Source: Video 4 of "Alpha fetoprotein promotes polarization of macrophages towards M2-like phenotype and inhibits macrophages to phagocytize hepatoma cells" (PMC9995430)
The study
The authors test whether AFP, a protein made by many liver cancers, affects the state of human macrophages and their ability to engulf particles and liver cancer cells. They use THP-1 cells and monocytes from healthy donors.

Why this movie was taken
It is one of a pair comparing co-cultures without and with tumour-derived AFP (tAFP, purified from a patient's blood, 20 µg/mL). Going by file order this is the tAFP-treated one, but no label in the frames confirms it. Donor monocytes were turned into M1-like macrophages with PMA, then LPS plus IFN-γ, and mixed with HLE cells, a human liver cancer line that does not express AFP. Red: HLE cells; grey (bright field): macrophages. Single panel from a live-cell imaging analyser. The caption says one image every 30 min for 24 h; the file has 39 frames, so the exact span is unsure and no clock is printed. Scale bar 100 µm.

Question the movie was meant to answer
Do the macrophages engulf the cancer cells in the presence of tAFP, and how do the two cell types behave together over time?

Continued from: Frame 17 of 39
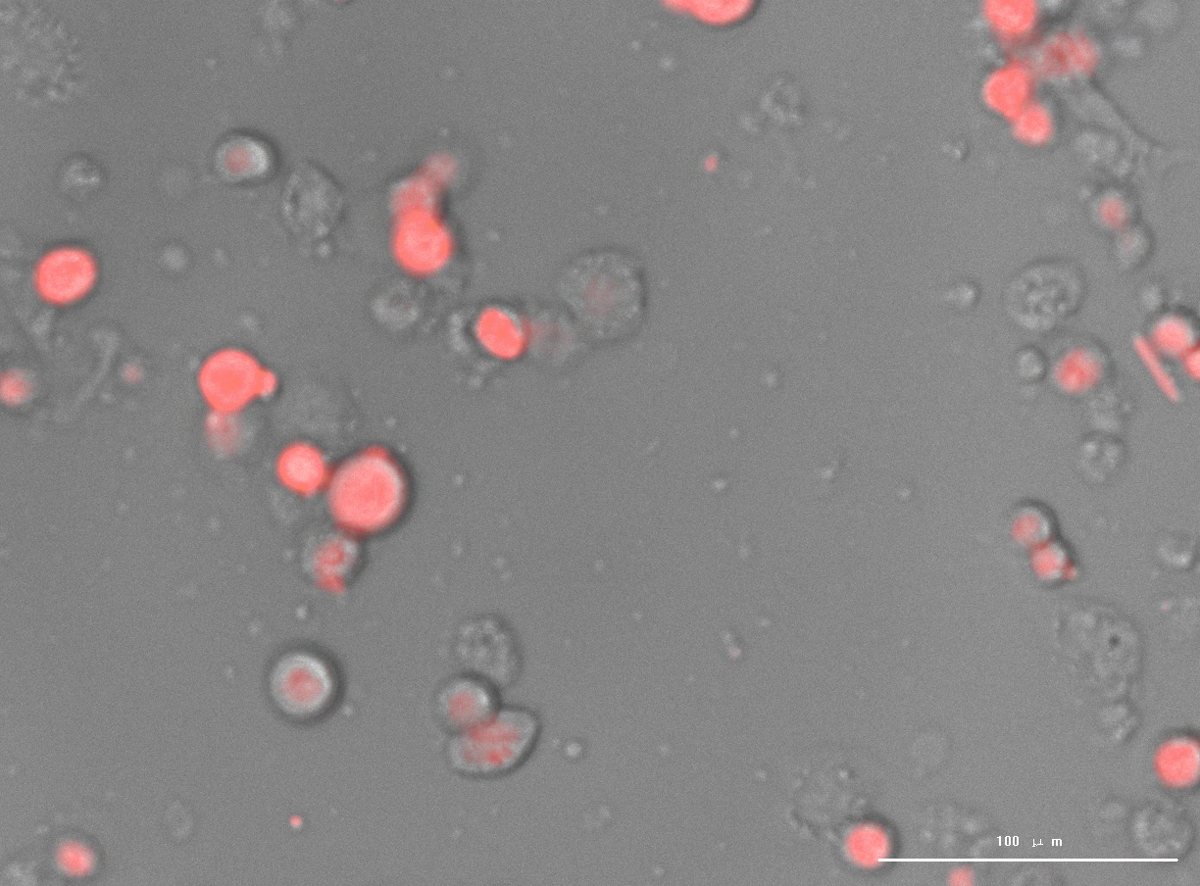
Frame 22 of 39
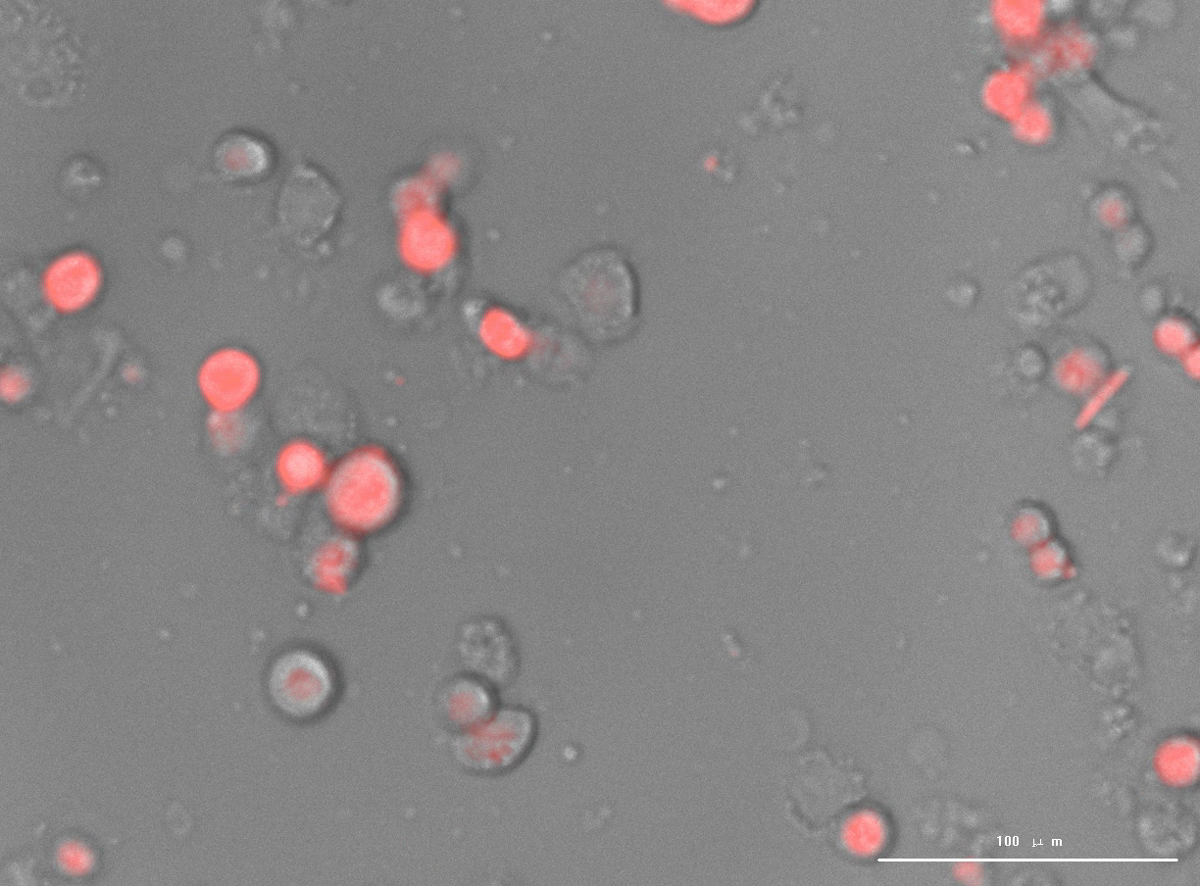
Macrophages spread and probe, but complete no visible engulfment, and no large, bright HLE cell abruptly loses its label, so the burst of lytic death has paused. At upper right, the thin macrophage process broadens from frame 18 into a flattened, granular sheet that still ends at the HLE cluster. This probably reflects lamellipodial spreading with cytoplasm flowing into the protrusion. The large pale cell near the centre draws in, becoming angular with a sharper margin, and a macrophage farther right extends a clear lamella away from its granular body.

The partial cup beside the oval HLE cell now looks more like a small knob, which weakens my capture reading there. On the opposite side, the pale cell that keeps a patch of label at the contact spreads a thin sheet away from the target. Spreading suits a living macrophage holding nibbled label better than a leaky remnant, but the HLE cell stays bright and exposed.

In the left cluster, the small HLE cell puts out a labelled bud by frame 20, drawn onto a thin neck by frame 21 where a pale granular cell is spreading beneath it. This could be a bleb or the start of nibbling (trogocytosis).

The fragment on the left HLE cell is gone by frame 18, supporting loosely adhered debris. The labelled rod shifts about 20 µm by frame 20 and rests against a patchily labelled cell, not internalised.

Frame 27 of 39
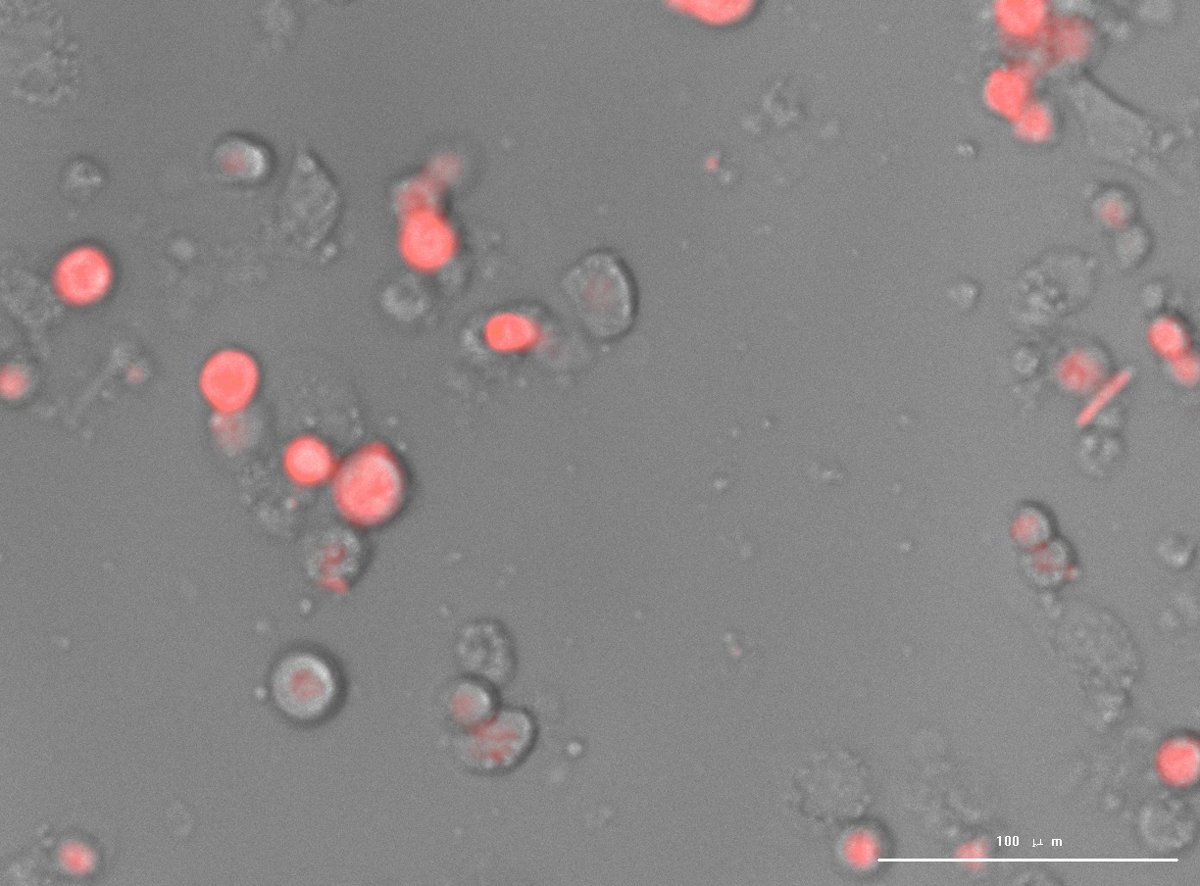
Label loss resumes, including one whole, bright HLE cell, and the macrophages keep spreading, but no complete engulfment is visible. At the lower edge, an HLE cell about 15 µm across, lying against a flattened macrophage, loses about a third of its label between frames 24 and 25 and keeps a core inside a pale rim. The macrophage touches it but does not surround it, so membrane failure fits better than uptake. Contact-dependent killing is possible, but isolated cells fade as well.

The lower cell of the right-hand pair and the patchy cell beneath the left cluster both turn pale and granular by frame 26, the latter keeping only streaks of label. Leakage from already damaged HLE cells probably explains this best. If the patchy cell is instead a macrophage, the fading could be degradation of its cargo.

In the left cluster, the bud on the small HLE cell hangs on a thin thread until about frame 26, then separates and dims over the adjoining granular cell. This is a plausible case of nibbling (trogocytosis), though a shed bleb sticking to the macrophage would look the same.

Near the centre, the oval HLE cell turns and has pale cytoplasm along more of its edge. This partly revives the capture candidate, but its label stays bright, and it may simply lie on a spread macrophage. At upper right, the macrophage sheet becomes broader and more triangular.

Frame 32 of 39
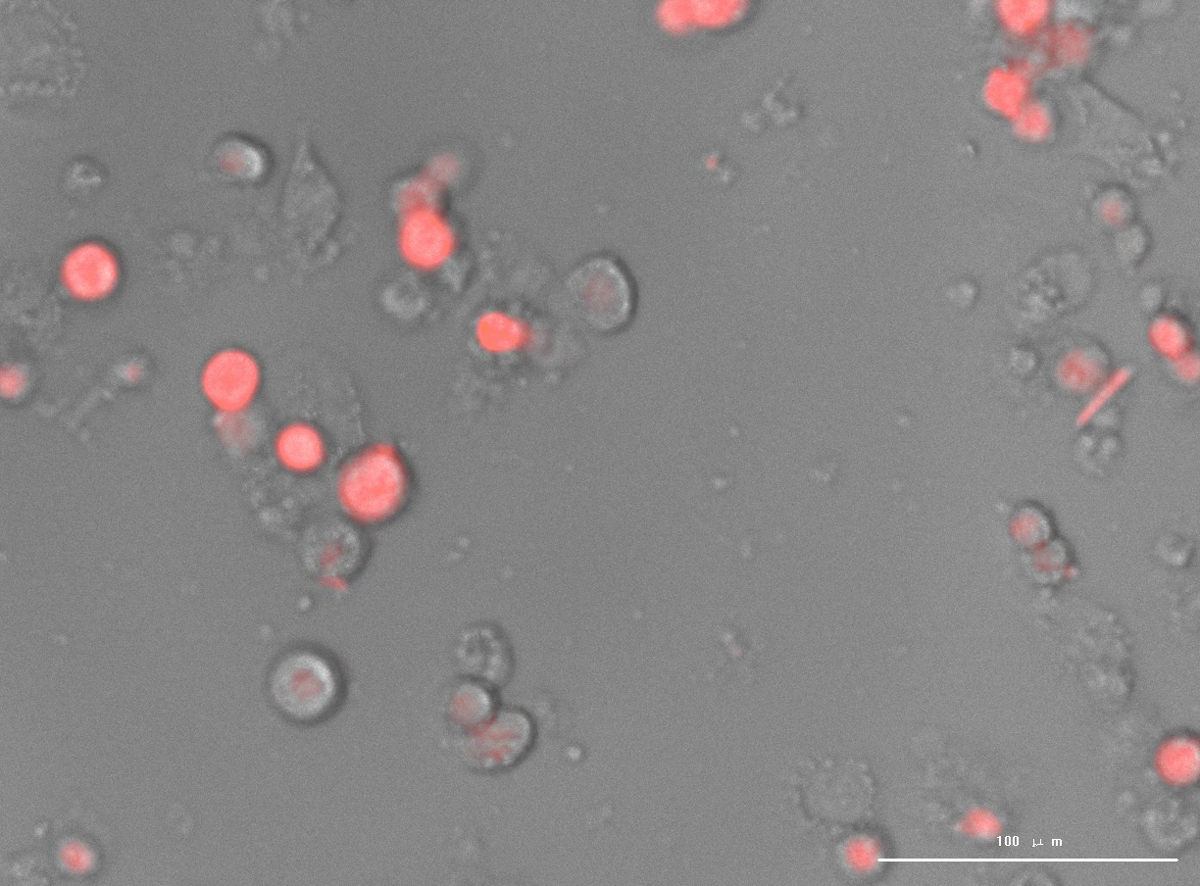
Macrophages keep deforming around tumour cells and shifting their contacts, while the bright HLE cells hold their label, so lytic death has paused again. The strongest capture candidate remains near the centre, where granular cytoplasm now spreads on several sides of the once-oval HLE cell, which is pulled a few micrometres and becomes lobed. Actin-driven spreading and traction from a macrophage would fit, but the target stays bright and this flat view cannot tell whether it is inside the macrophage or lying on it.

At lower right, an irregular labelled body moves about 10 µm into a granular, sheet-like cell by frame 29, then stays there. A macrophage may be drawing in tumour material, although surface attachment would look similar.

In the left cluster, the small HLE cell separates from the largest one, which keeps a small bud. The labelled speck on the adjoining granular cell disappears, compatible with digestion or dispersal. Above, a macrophage becomes spindle-shaped with a tapered process, showing renewed polarity without clear migration.

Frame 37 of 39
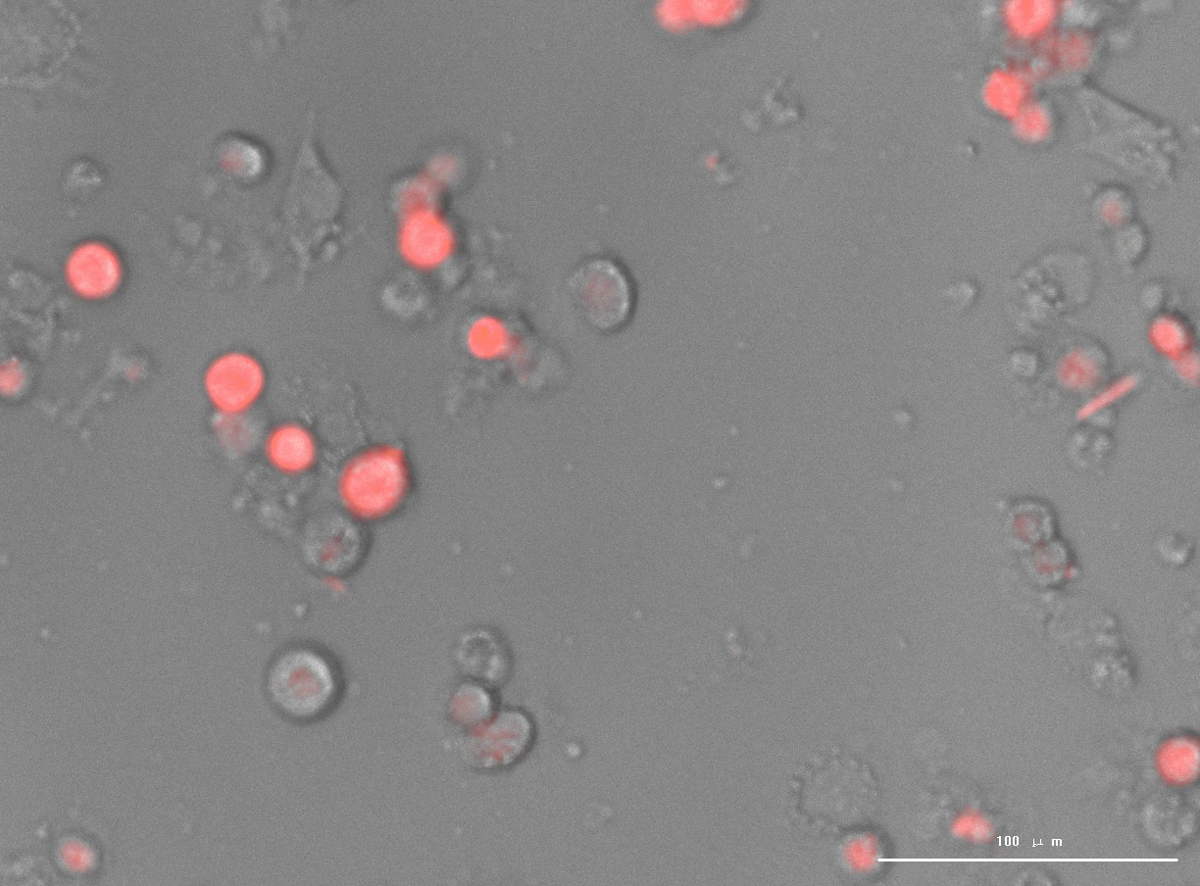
Macrophages keep pulling on tumour material and may be removing pieces, but no whole HLE cell is visibly taken in. At the central capture candidate, the HLE cell's lobe shrinks over frames 33–35 and the cell rounds up a few micrometres away, leaving faint label over the adjoining pale, granular cytoplasm. Nibbling (trogocytosis) would fit, as would elastic recoil with a shed or leaky fragment left behind. The main body stays bright, so my reading of it as a whole-cell capture is weakened.

At lower right, the labelled body within the granular sheet becomes elongated and lobed, consistent with a macrophage deforming or breaking up cargo, though surface debris could do the same.

The upper cell of the small right-hand pair loses most of its remaining label between frames 34 and 36 and turns granular, as its partner did earlier. No macrophage encloses it, so a second membrane failure is likelier than uptake. At far left, the small labelled speck touching the loose strand also dims; it is probably debris rather than a cell.

The spindle-shaped macrophage keeps its tapered process without migrating. The large bright HLE cells keep their label, so late death is limited to already pale, damaged cells.

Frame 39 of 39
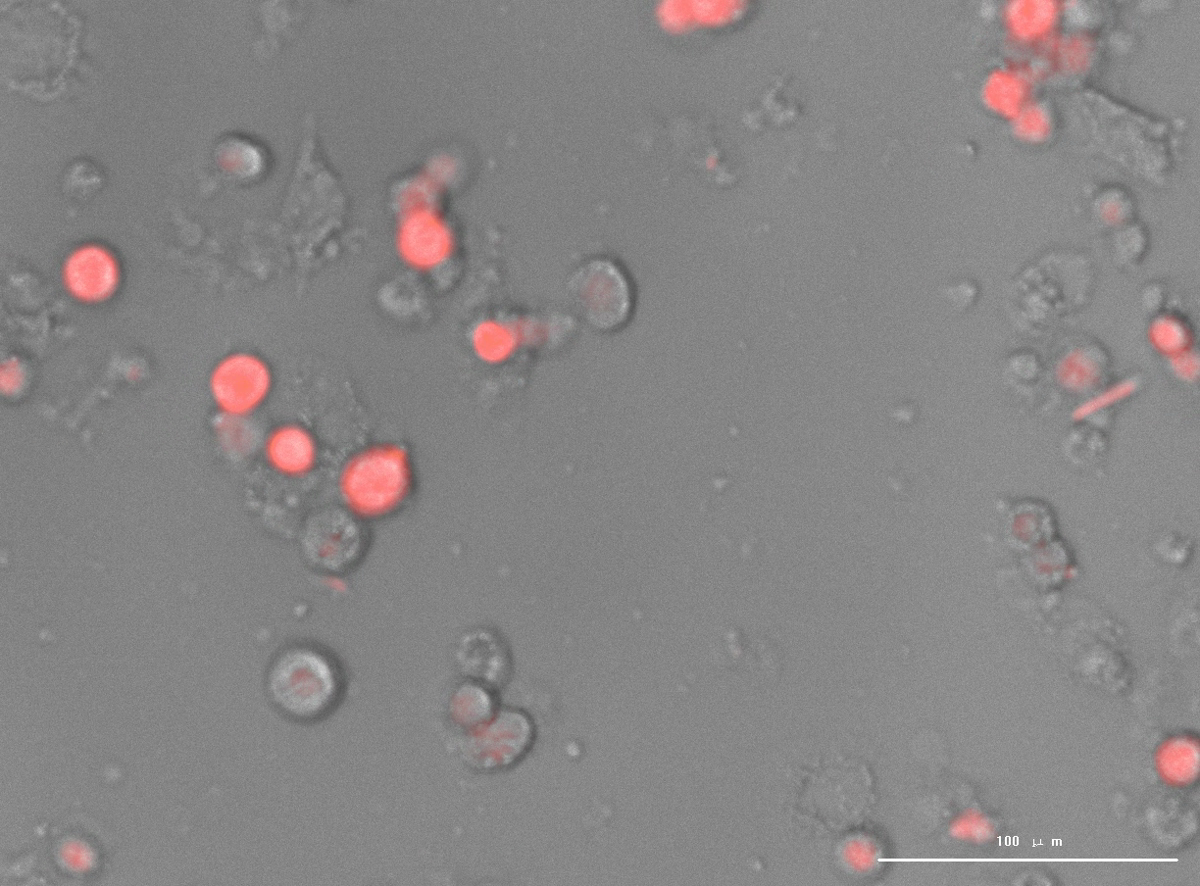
The movie ends with macrophages still tugging at tumour cells, without a visible whole-cell engulfment. At the central capture candidate, the faintly labelled material and its pale, granular surround swing from below the HLE cell's side to a nearly straight strand by frame 39, reaching toward the large pale cell. The HLE cell shifts a few micrometres and becomes less round but keeps its label. A macrophage pulling on a tethered piece, as in nibbling (trogocytosis), would fit. The material is still joined to the HLE cell, so my earlier idea of a fragment left behind after recoil looks less likely, though a stretched, leaky neighbour remains possible.

The lower-right labelled body keeps its lobed shape and its label, so digestion there is unproven. Near the top centre, a faint granular patch appears beside a labelled speck in the last frame only; it may be an arriving macrophage, but one frame cannot show that it is handling the speck.

The large HLE cells remain bright. Overall, this well supports contact, pulling and possible partial uptake, but alone it cannot show what tAFP changes.

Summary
Macrophages must bind a target, judge its surface signals, close an actin-driven cup around it and digest it. Here, M1-like macrophages visibly reached only the early steps. Times assume 30 min per frame, about 19 h in total. By frames 3–6 (1–2.5 h), macrophages were spreading, changing shape and moving between HLE cells. Over frames 1–6 (0–2.5 h), at least four pale-rimmed, partly labelled cells lost about two thirds to three quarters of their label, gradually and in step, while smooth HLE cells kept theirs. Single cells then lost label abruptly at frames 7–12 (3–5.5 h), 16–17 (7.5–8 h), 24–26 (11.5–12.5 h) and 34–36 (16.5–17.5 h), which fits membrane rupture better than digestion. Macrophages spread into wide sheets from about frame 18 (8.5 h), and one became spindle-shaped. At the central pair, granular cytoplasm extended around an HLE cell by frame 32 (15.5 h), but the cell rounded up again by frame 35 (17 h). By frame 39 (19 h) it was still bright and joined to a faintly labelled strand. Several HLE cells kept strong label to the end.

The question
The movie answers partly. It clearly shows macrophages persistently touching HLE cells and spreading beside them. It shows no bright, whole HLE cell being enclosed and then digested. Antibody-coated tumour cells can be swallowed within minutes (PMC4622648), so a cup could close between frames, but an enclosed bright cell should then remain visible. The best candidates for partial uptake are the central pair (frames 12–39), where partial wrapping reversed; the bud drawn off a small HLE cell over a granular cell (frames 20–27); and the labelled body within a granular sheet at lower right (frames 29–39). Nibbling or debris uptake is plausible, but unproven in flat images. Cells already holding label at frame 1, including the lower-centre cell whose labelled body broke into streaks by frame 17, could be earlier uptake or leaky HLE cells.

The paired movie, untreated by file order, also shows abrupt label loss and a broad cell whose internal label fades. Its total label fell to about 26% between frames 2 and 39, against 47% here. These are single fields with different starting mixtures and no printed treatment, so the difference cannot show whether tAFP promotes, blocks or leaves engulfment unchanged.

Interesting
First, a nearly isolated HLE cell at lower left loses about half its label by frame 8 and about 97% by frame 39 while staying round, with no macrophage visibly against it. Label loss therefore need not mean phagocytosis. Bleaching is an unlikely sole cause, because a labelled rod elsewhere does not fade to match. HLE-only wells with a membrane-impermeant death dye would separate leakage from death.

Second, HLE cells never spread, and the largest narrows from about 32 to 23 µm while keeping its label. Poor attachment or apoptotic shrinkage could explain this and would alter "eat-me" signals. In other work, macrophages tend to nibble antibody-coated targets with a slack cortex and to swallow tense ones (PMC12716991), so target condition may bias what is seen here. Annexin V and caspase reporters, with pre-attached HLE cells, would help.

Third, a macrophage at the lower edge stays beside one HLE cell throughout and flattens without enclosing it, and that HLE cell abruptly loses about a third of its label at frame 25. This may be contact killing without eating, or coincidental death of a weakened cell; both are guesses. Confocal imaging with macrophage-membrane and pH-sensitive labels, a death dye, and CD47 blockade would separate killing, nibbling and uptake.

